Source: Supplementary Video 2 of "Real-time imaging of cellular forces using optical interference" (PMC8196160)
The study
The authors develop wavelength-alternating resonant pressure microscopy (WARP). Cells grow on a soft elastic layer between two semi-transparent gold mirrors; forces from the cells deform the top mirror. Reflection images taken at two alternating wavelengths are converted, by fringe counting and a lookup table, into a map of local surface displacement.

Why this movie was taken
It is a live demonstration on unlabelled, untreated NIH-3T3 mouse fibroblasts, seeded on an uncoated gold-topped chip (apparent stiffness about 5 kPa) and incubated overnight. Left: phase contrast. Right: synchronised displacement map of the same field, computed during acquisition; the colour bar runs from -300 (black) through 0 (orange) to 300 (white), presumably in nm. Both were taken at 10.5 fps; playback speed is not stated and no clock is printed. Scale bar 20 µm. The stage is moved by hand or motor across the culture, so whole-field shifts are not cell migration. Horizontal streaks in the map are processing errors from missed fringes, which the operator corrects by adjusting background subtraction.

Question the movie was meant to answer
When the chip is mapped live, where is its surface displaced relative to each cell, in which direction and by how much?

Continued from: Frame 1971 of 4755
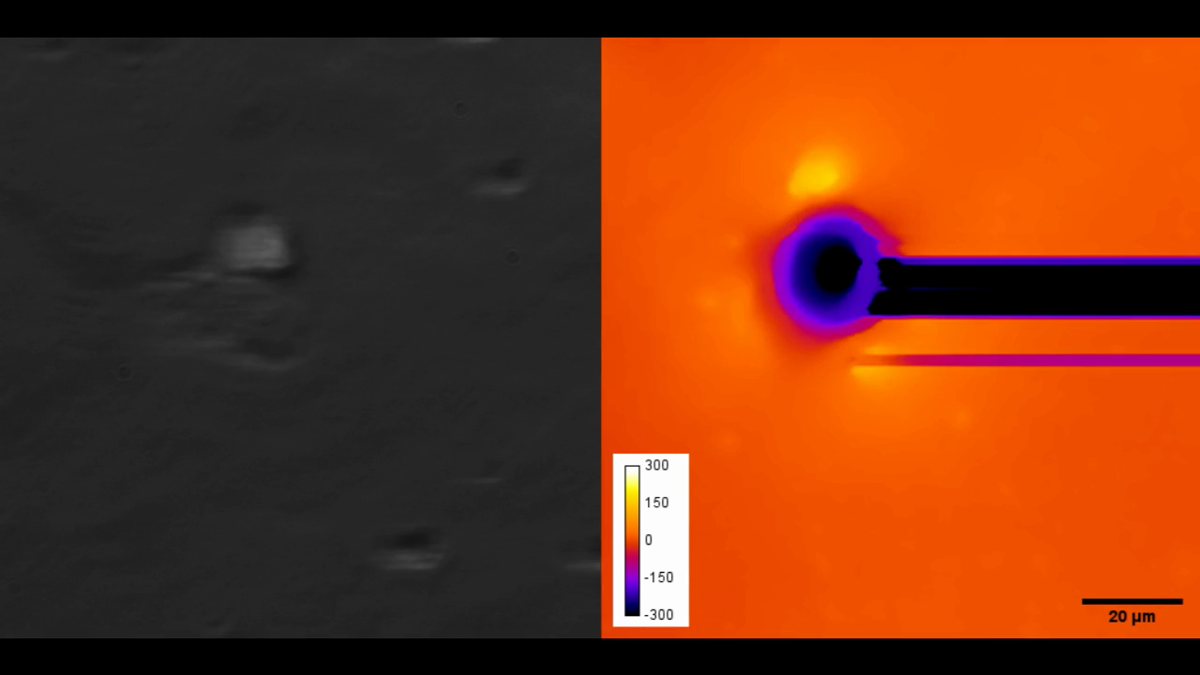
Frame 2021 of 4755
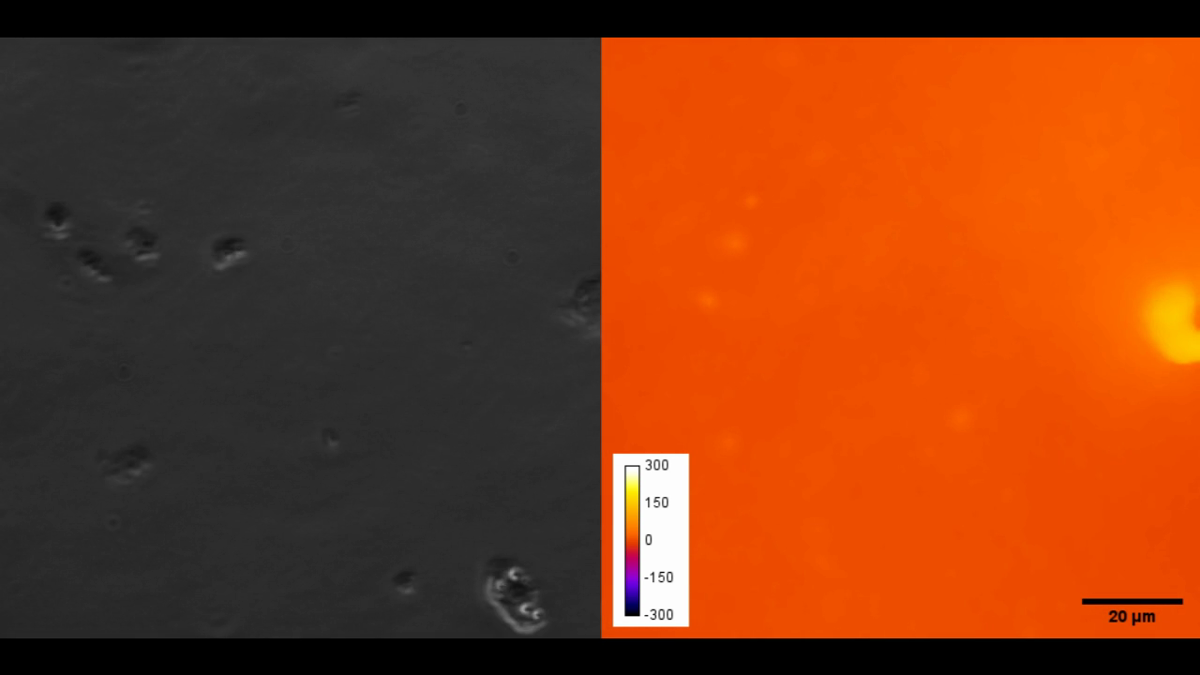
The stage leaves the fan-bearing fibroblast, whose dent passes out of view without the cell itself visibly relaxing, and crosses ground where nothing pulls measurably. Small fragments and granular bodies lie there, the largest about 12-15 µm long, yet the surface beneath them stays near zero. That body is probably a dead cell or clumped debris. Simply resting on the chip therefore leaves little mark, and the large displacements seen elsewhere fit cells that actively couple contractile cytoskeleton to their adhesions.

At the edge of view, another cell does lift the surface, by roughly 150-200, in a broad crescent around its visible margin. The surface falls again on the crescent's inner side, perhaps the start of a dent under the hidden body. A curved row of adhesions could share the pull, but too little of the cell shows to exclude an elastic rim. The lift holds steady for the roughly 1 s it is visible.

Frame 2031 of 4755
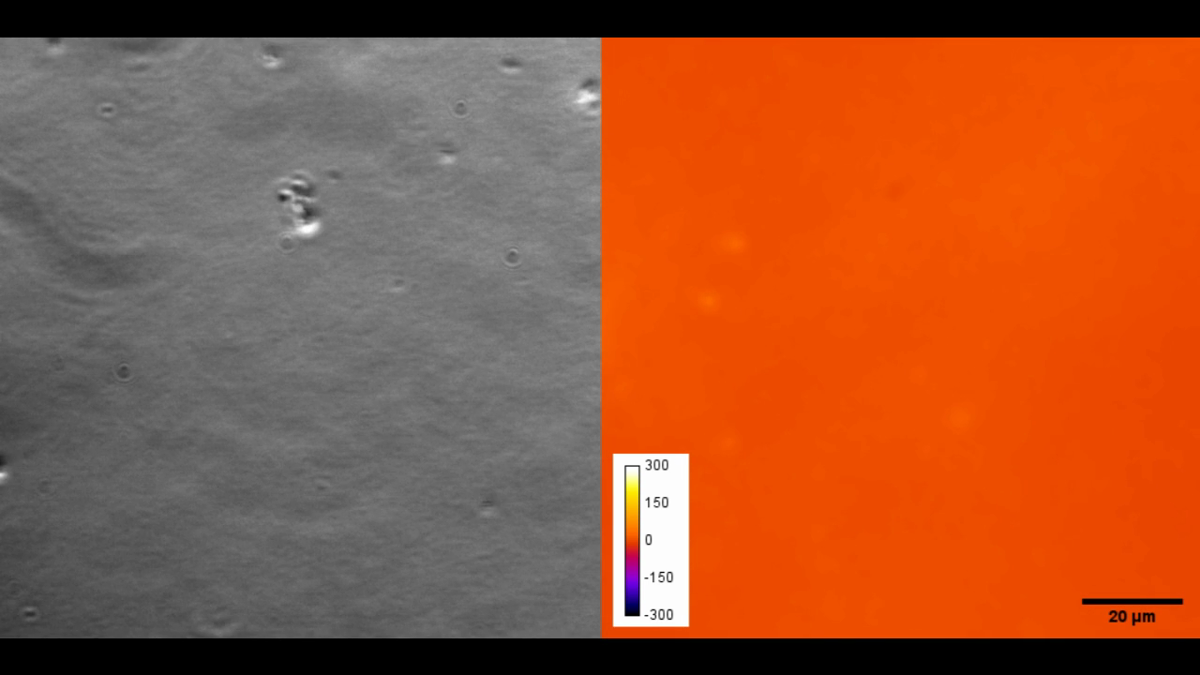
No measurably contracting fibroblast is in view now: the cell with the crescent-shaped lift has left the field, and nothing shows that it relaxed. Between the two positions the map jumped to roughly +150 across much of the field, broken by a sharp-edged band. This happened during rapid stage travel and cleared within about 1 s, so it was fringe error rather than a cell pulling.

The new ground works as a natural control. A granular clump about 13 µm long, probably a dead cell or debris, leaves at most a barely detectable dip beneath it, far weaker than the dents under spread fibroblasts. This second example strengthens the view that large vertical displacements require a cell actively tensing its actomyosin against adhesions. A soft, curved shadow nearby also leaves no mark and is probably out-of-focus material.

The main pinpoint rises again stayed fixed through the move, and the same three points appeared as pits early in the movie. Both facts place them in the optics or the processing rather than on the chip, so they are not adhesions.

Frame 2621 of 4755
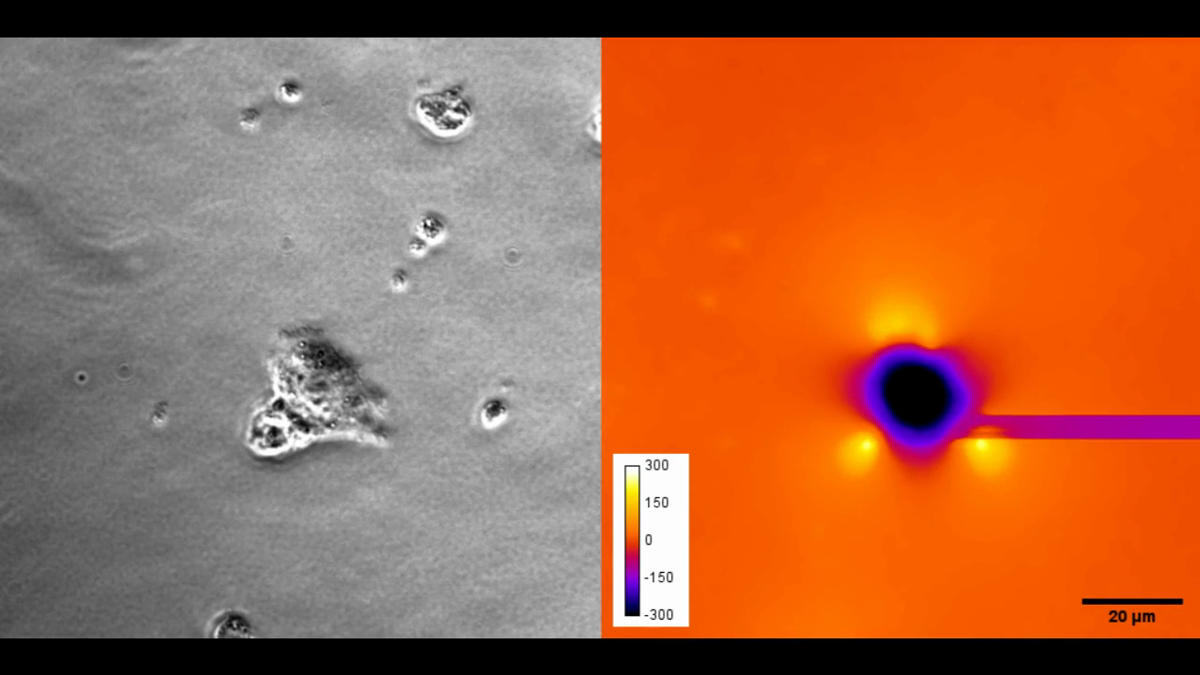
This triangular fibroblast pulls up at its three corners and presses down between them, the clearest multipolar case so far. Lifts of roughly 150-220, about 23-30 µm apart, sit at or just beyond the corners, while the central dent saturates past -300 and bulges outward between them. Corner adhesions joined by actomyosin along the edges and over the body would produce this layout, though the actin is unseen. The bright rounded body lies by a lifted corner, not over the dent, so bulk alone does not explain the sinking. The pattern holds for about 19 s if every acquired frame is shown, a steady load apart from fringe streaks and steps.

Cells passed on the way link shape to pull: a compact round one sank the surface by nearly 200 with scarcely any lift, a ragged rounded one made a deeper dent with weak lifts, and a spindle had strong lifts near its two tips. Pointed corners therefore probably concentrate adhesions and tension. In one clump, only one rounded cell left a clear dent, near -100, so mechanical coupling again varies.

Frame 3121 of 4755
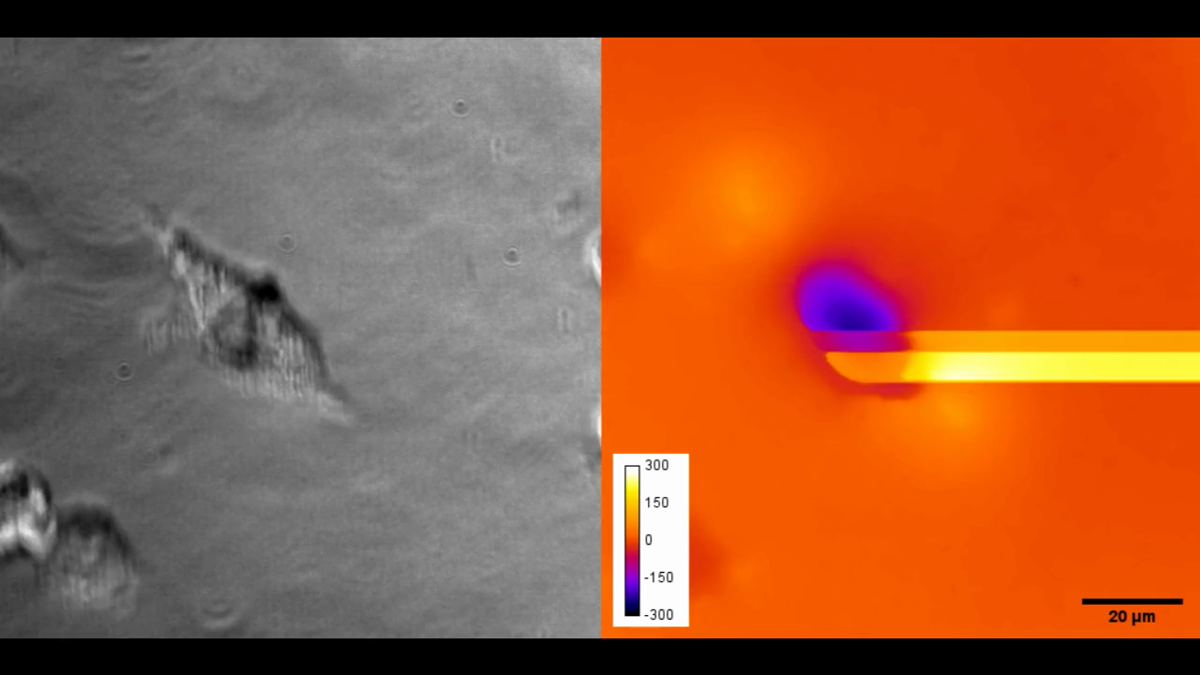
The triangular fibroblast held its three corner lifts and saturated dent for a further 24 s or so if every acquired frame is shown, strengthening the case for a steady contractile load. The stage then crossed several small rounded cells or cell remains over a virtually flat map, and reached a long spindle fibroblast.

The spindle pulls up almost exactly at its two tips, nearly 60 µm apart, and pushes down beneath its presumably nuclear body, with the dent elongated along its axis. Yet its lifts are broad and below about 100, and its dent reached roughly -220 before the fringe error cut through it. Greater length and pointed tips therefore do not guarantee larger vertical displacement, which qualifies my last note. Lower myosin tension or weaker adhesions may explain it. A mostly sideways pull would not by itself hide the load, because inward pull on a film-topped chip is thought to bow the surface as well (PMC12643016).

A neighbour's tapered tip carries a faint lift too, while an adjacent rounded cell makes only a shallow dip.

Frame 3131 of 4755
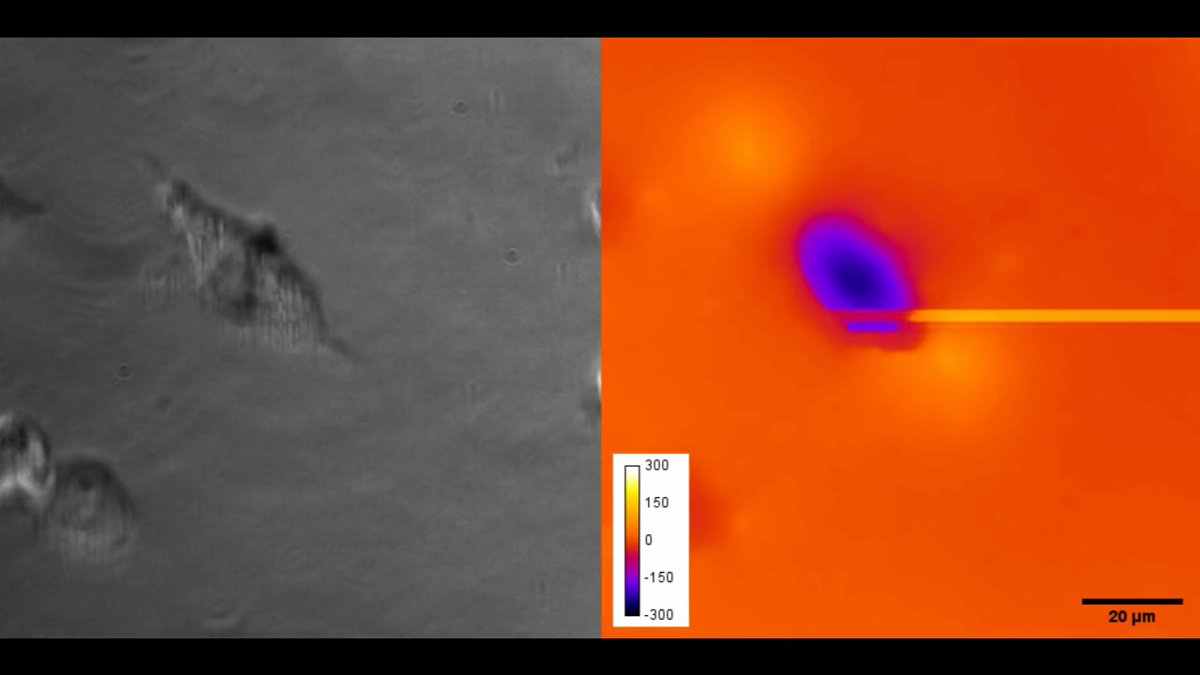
The spindle fibroblast shows no visible change in pull over this interval, about 1 s if every acquired frame is shown. The stage carries it roughly 10 µm, and its dent and both tip lifts travel along with their spacing of nearly 60 µm preserved, so the load belongs to the cell and is probably held by the same adhesions and cables.

The retreating fringe error now exposes most of the dent. Its floor lies at about -230, clear of the scale limit, so this cell's vertical displacement really is modest and was not just hidden by the error.

The dent is clearly longer along the cell's axis than across it, unlike the one under the strongly pulling cell with anchors only 37 µm apart. Here the lifts are weak and far from the body, so they probably counteract the sinking less, leaving the dent to follow the elongated nuclear region and the cables over it. The neighbour's faint tip lift also persists.

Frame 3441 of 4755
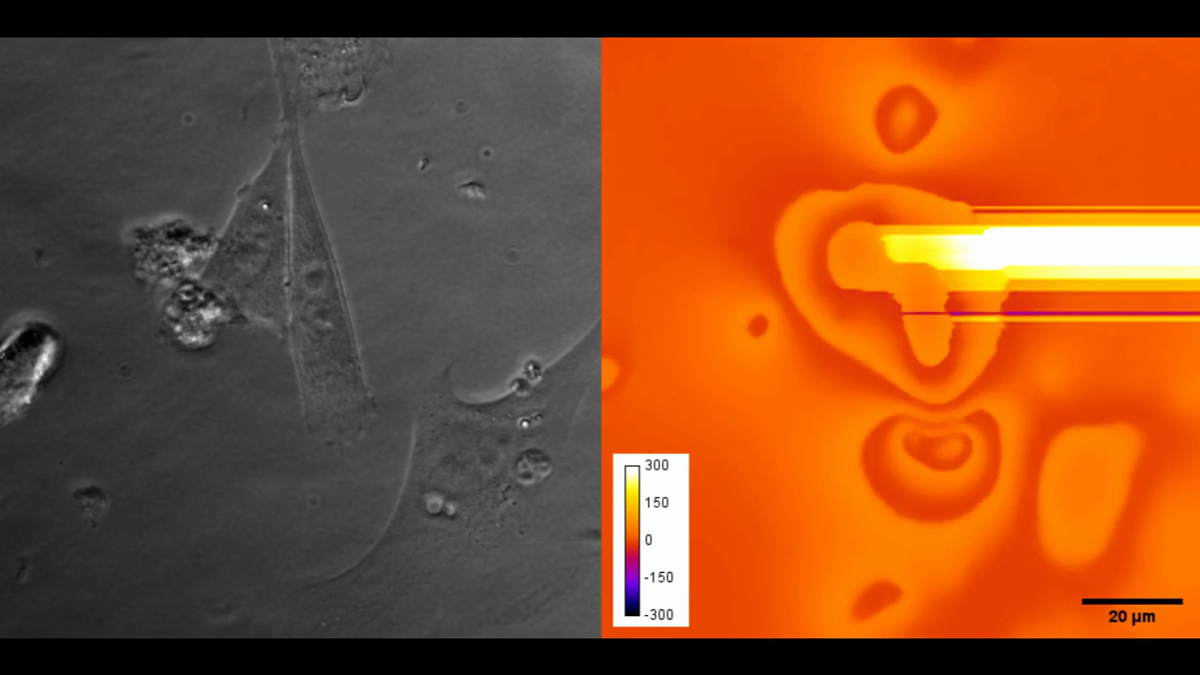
Two wedge-shaped fibroblasts, lying side by side and newly brought into view, pull the surface up at their ends and sink it past -300 beneath their bodies. The dent had two saturated lobes, one under each cell, which suggests that each cell's own contraction bows the surface beneath it. Lifts stood near the shared apex and just beyond the long cell's broad base, about 65 µm apart, with a third of about 170 at the tip of the granular clump attached to the other cell. The base lift was larger and saturated, so pointed tips are not required for strong pull, and the weak spindle's length alone no longer explains its small lifts.

Neither fibroblast has relaxed: the map has collapsed into rings tracing the former dent and lifts while both cells keep their shape, a sign of missed fringes. The spread neighbour with curved edges also dents the surface, but fringe errors obscure its depth.

On the way, a bright lens-shaped body beside a vacuolated, probably dying cell sat on a round mound rising by about 230, with a smooth halo some 45 µm in radius. No central dent flanked by discrete lifts accompanies it, so this is not the contractile pattern; a particle or defect in the elastic layer is a likelier guess, and the pit at its centre is probably a fringe error. The mound moved with the stage, so it belongs to the chip or what lies on it.

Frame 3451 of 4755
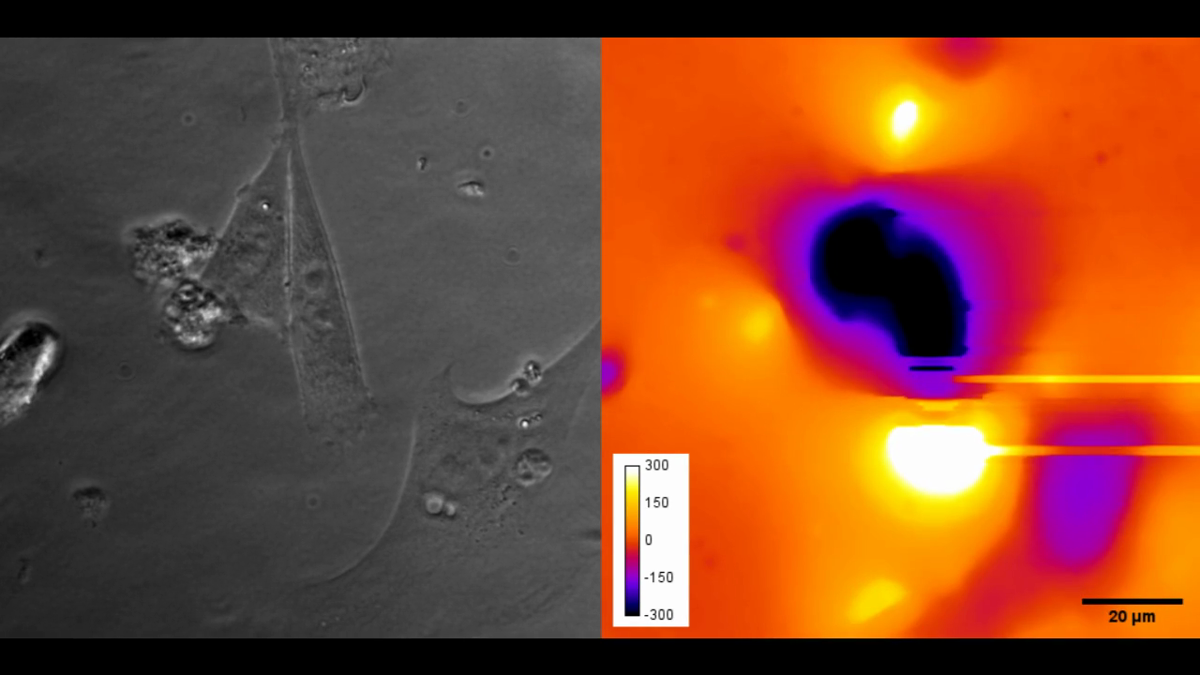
The paired wedge-shaped fibroblasts have kept their tension. Within about half a second the map recovers from missed fringes, restoring the dents and lifts in place while neither cell changes shape. This confirms that the collapse was not relaxation. The dent's two saturated lobes again match the two cell bodies, and lifts stand near the shared apex and just beyond the long cell's base, still about 65 µm apart. Streaks still cut the zone between dent and base lift, so how abruptly push gives way to pull there is unknown.

The neighbour's dent is now readable: the surface sinks by about 150 beneath its spread body, with a shallower trough running toward a lift of roughly 180 just past the end of its long concave edge. In other fibroblasts, such arcs are contractile actin bundles bowed inward between adhesions, so this lift probably marks one anchor, and a strong one for a cell with so modest a dent. The bright elongated cell at the field's edge also makes a small dent.

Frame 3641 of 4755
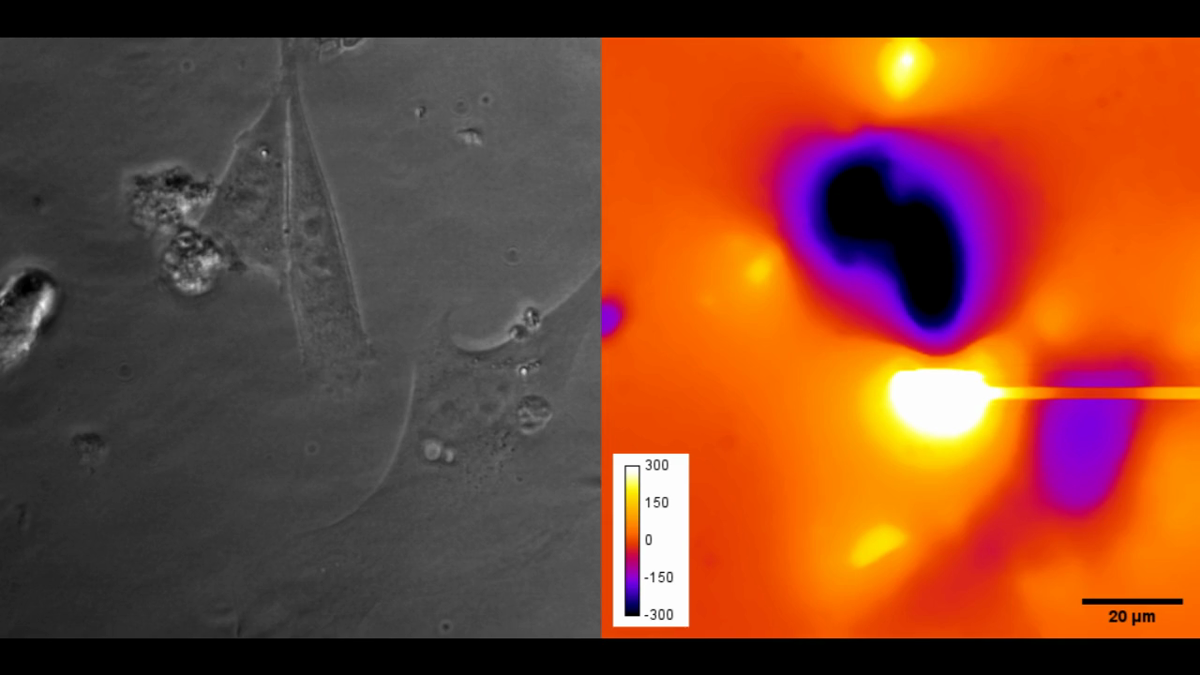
The paired fibroblasts hold a steady load over about 18 s if every acquired frame is shown. Fringe errors scramble the map early on, but once they clear, the two-lobed dent and both end lifts keep their shape and spacing, even as the stage carries the cells roughly 10 µm.

The zone hidden by streaks is now readable. The surface climbs from about -300 beneath the long cell to beyond +300 at its base within about 12-15 µm, so push gives way to pull abruptly. Actomyosin ending on a dense cluster of adhesions along the ragged base margin would probably concentrate the pull this way. The last 170 or so of that climb falls within about 2 µm, along the lift's oddly straight inner edge, which looks like a fringe step; the true slope may be gentler.

The spread neighbour also shows a faint lift, perhaps 70, at the pointed corner where its shorter concave edge ends. Together with the persistent lift near its long edge's end, this supports tensed arcs strung between anchored corners.

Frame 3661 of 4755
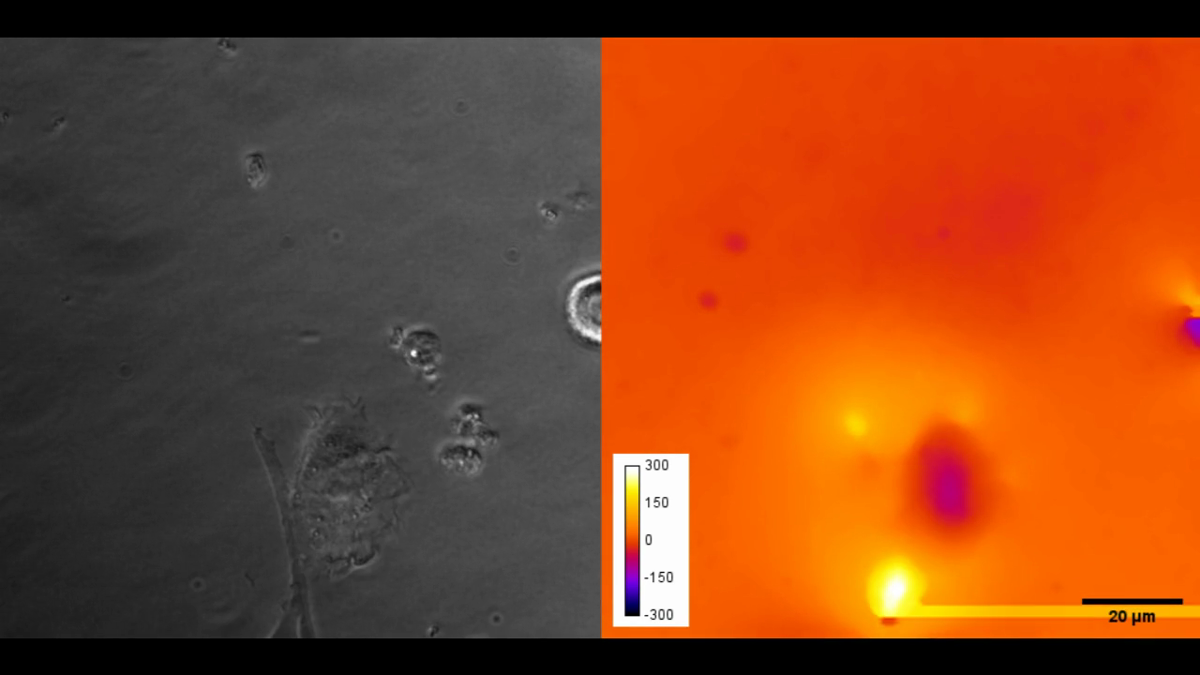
Around the wedge-shaped pair's apex, the fibroblasts turn out to pull at more than one point. The stage has carried the two bodies out of view with no visible relaxation, though missed fringes scrambled the map on the way. The neck beyond the apex continues as a thin process whose tip lifts the surface by roughly 150-165, about 34 µm from the stronger neck lift. So the shared apex I treated as the pair's end may not be the end, if the process is theirs. Unlike the fan cell's long process, this one is visibly anchored at its tip, but the neck probably bears more of the upward load.

A thin, ragged fibroblast tapers into the same neck and may share that load. It dents the surface by only about 80, with a faint lift at its far margin, so its actomyosin tension is probably lower.

Nearby granular clumps leave no clear mark, whereas a bright round cell at the field's edge shows adjacent sinking and lifting.

